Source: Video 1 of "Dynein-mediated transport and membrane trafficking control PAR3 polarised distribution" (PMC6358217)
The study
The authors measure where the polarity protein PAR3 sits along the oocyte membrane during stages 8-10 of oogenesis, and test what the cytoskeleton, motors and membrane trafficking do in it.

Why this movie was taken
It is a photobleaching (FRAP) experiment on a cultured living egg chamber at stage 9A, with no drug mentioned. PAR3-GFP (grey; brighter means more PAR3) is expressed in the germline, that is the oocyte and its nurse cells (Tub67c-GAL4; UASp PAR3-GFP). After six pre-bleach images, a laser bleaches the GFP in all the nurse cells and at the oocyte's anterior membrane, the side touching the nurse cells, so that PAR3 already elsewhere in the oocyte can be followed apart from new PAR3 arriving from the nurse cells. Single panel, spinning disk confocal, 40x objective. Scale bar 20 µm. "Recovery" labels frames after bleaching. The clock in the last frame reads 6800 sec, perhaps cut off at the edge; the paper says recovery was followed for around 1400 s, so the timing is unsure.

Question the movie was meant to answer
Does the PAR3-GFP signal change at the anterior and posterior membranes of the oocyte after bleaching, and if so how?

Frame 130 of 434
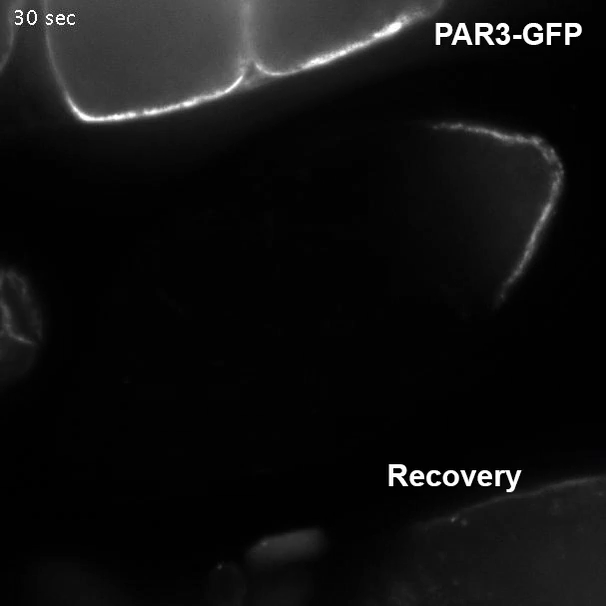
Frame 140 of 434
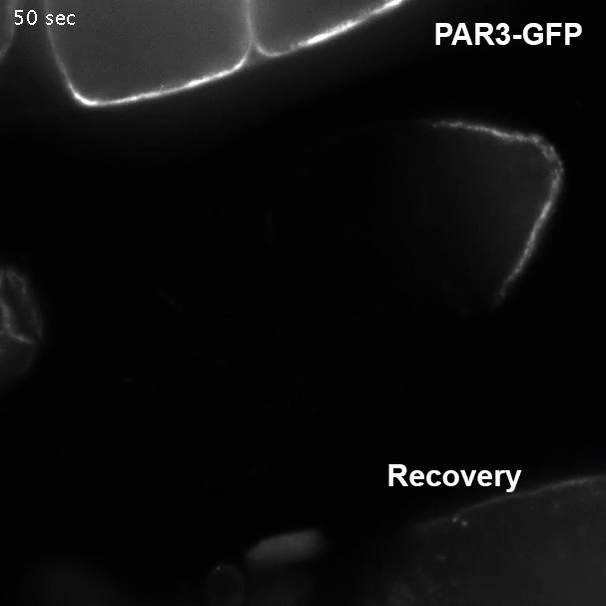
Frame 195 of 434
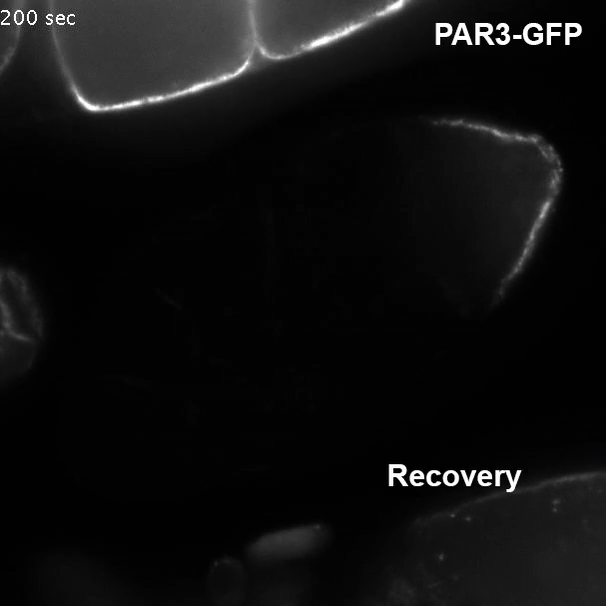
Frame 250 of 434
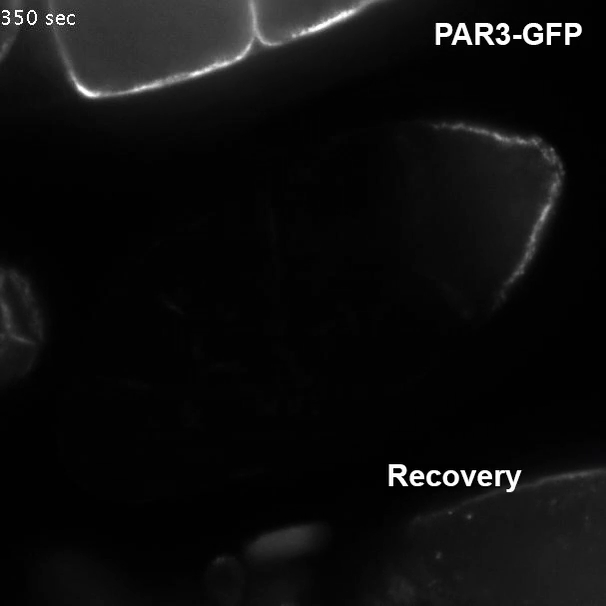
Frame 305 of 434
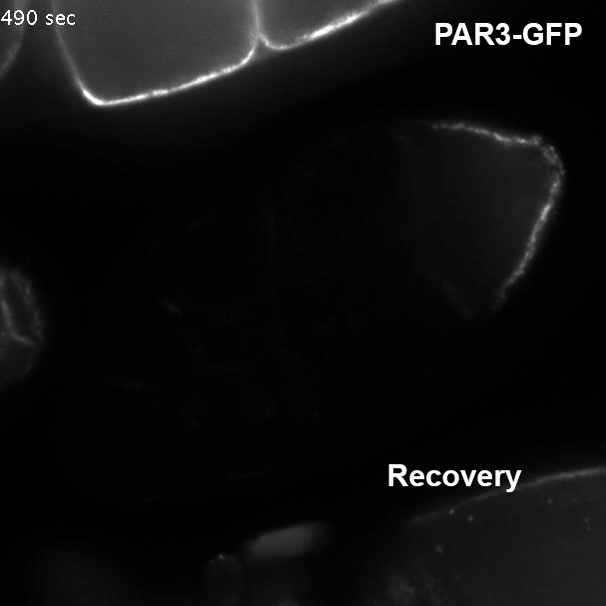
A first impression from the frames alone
The posterior pole loses PAR3 before its flanks. Seen: PAR3-GFP at the pole is weaker than on the flanks from the start. It falls further from the first minutes to about half its early post-bleach peak by 2600 s, while both flanks stay near their level past 1400 s. Known: PAR-1 acts at the posterior and weakens PAR3 cortical binding. Inference: PAR3 is released faster at the pole, so this may show posterior exclusion while it is being completed. The flanks act as an internal control against general photobleaching. Tilt or wrinkling of the curved pole could imitate part of the loss.

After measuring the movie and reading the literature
Egg cell's rear tip loses PAR3 first
In one living fly egg cell (1 of 1 that could be measured), the polarity protein PAR3 at the rear tip of the membrane falls to about half in roughly 25 to 40 minutes while the membrane on either side loses much less.

What could not be tested comes first. There is no membrane marker, no z-stack, no photoactivation and no second movie, so this is 1 of 1 oocyte in one plane, and the cause of the loss is untested.

The paper describes PAR3 being excluded from the posterior membrane as the oocyte polarises. The question is whether one living oocyte shows this starting at the tip.

It does. Relative to 30-50 s after bleaching, the pole is at 0.76 by 480 s, 0.52 by about 1340 s and 0.45 at 2000-2600 s; the upper flank is 0.91, 1.02 and 0.97, the lower 1.00, 0.87 and 0.83. Sliding a window of the pole's size along the outline, none of 88 overlapping positions outside the pole lost as much. The pole was already weaker before bleaching. From 3200 s the view jumps, so later frames cannot extend the curve.

Several measurements cut against a stronger claim. The fall to about half depends on subtracting the cytoplasm; without that the pole falls to 0.59-0.69, with flanks at 0.84-0.98. Single flank bins reach 0.64-0.66. The pole is an oblique, spotted sheet whose width shrinks by about 13%, and a neighbouring chamber dims. These changes are smaller than the loss or absent from the flanks, but a slow geometric change at the curved tip is not excluded (0.18).

Whether PAR3 itself leaves, or only its label is exchanged, is inferred. The pole ends at 0.35 of its pre-bleach level and the cytoplasm beside it at 0.42-0.55, depending on background. That leans towards net loss without proving it. Little goes into the neighbouring rim. Faster release, endocytosis, microtubule transport and PAR-1 are not separated here; their roles come from published work.

The event is known. PMC6358217 reports PAR3 tending to be denser at the posterior than lateral membrane at stage 9A and the reverse at 9B, models exclusion at the posterior, and plots the posterior domain falling in this experiment to about 6800 s. Its posterior domain is a crescent that on this oocyte extends past the tip patch on at least one side, so its curve probably pools tip and flank. What I did not find there is tip against flank, through time, in one oocyte. This oocyte, labelled 9A, already has the low tip usual at 9B, so it is probably in transition.

I judge it most likely the known exclusion resolved in one cell (0.68): useful detail, not a new phenomenon. Fig. 8A shows at best a weak version by eye.

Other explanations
1. Tilt, wrinkling or slow focus change at the curved pole, ~0.18. For: the pole is a wide, double-edged, spotted sheet; its width shrinks ~13%; a neighbouring membrane dims ~25-35% by 1400-2600 s. Against: changes in shape are small beside the loss, flanks are steadier, and the loss is under way by 480 s. Late frames cutting the pole thin (width 5.9 px at 6200 s) still show it dimmer than the flanks, but that is another plane. Not excluded without a membrane marker.
2. Exchange with bleached molecules, faster at the pole, ~0.11 as the whole cause and likely a contributor. For: bleaching darkened the cytoplasm, which falls further near the tip. Against: the pole ends below the cytoplasm's remaining fraction, but that margin is background-dependent (0.35 vs 0.42-0.55).
3. Movement or clustering into the rim, ~0.03 as main cause. For: the -60 px bin rises to 1.18-1.28. Against: rim gain is about an eighth of the loss on one side, none on the other.
4. General photobleaching or display scaling: rejected as the cause of the difference; both would lower flanks and pole alike.

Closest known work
Nearest, opened: PMC6358217 (source). Same genotype and same event: PPM below LPM by 9B, posterior loss in FRAP. What is left as new: tip and flank followed over time in the same oocyte, with a tip half-time near 10 min and the loss confined to about +/-30 px; shown only between fixed stages, or pooled, in the paper.
PMC8791603 (opened, passages): Baz/Par-3 disappears from the posterior slightly later than aPKC/Par-6, and Par-1 phosphorylates Baz to exclude it; no live PAR3 curve in passages read.
PMC4197659 (opened, passages): Baz, Par-6 and aPKC disappear from the posterior; no PAR3 time course in passages read.
PMC2860254 (Doerflinger 2010): tried, not in the open collection, so an earlier live series there cannot be ruled out.

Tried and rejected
Window placement as the cause: 12 windows agree (0.43-0.59) and 0 of 88 outside windows match the pole. General photobleaching: flanks hold. Saturation: at most 2 pixels in post-bleach frames checked. Repeated frames: one frame per clock reading used. Frames from 385 on: rejected, the view jumps. Sideways sweeping: too little rim gain. My earlier wording that band width is unchanged: corrected, it shrinks ~13%. Published PPM boundary: reconstructed on the lower side only. Fig. 8A as a repeat: by eye only, weak.

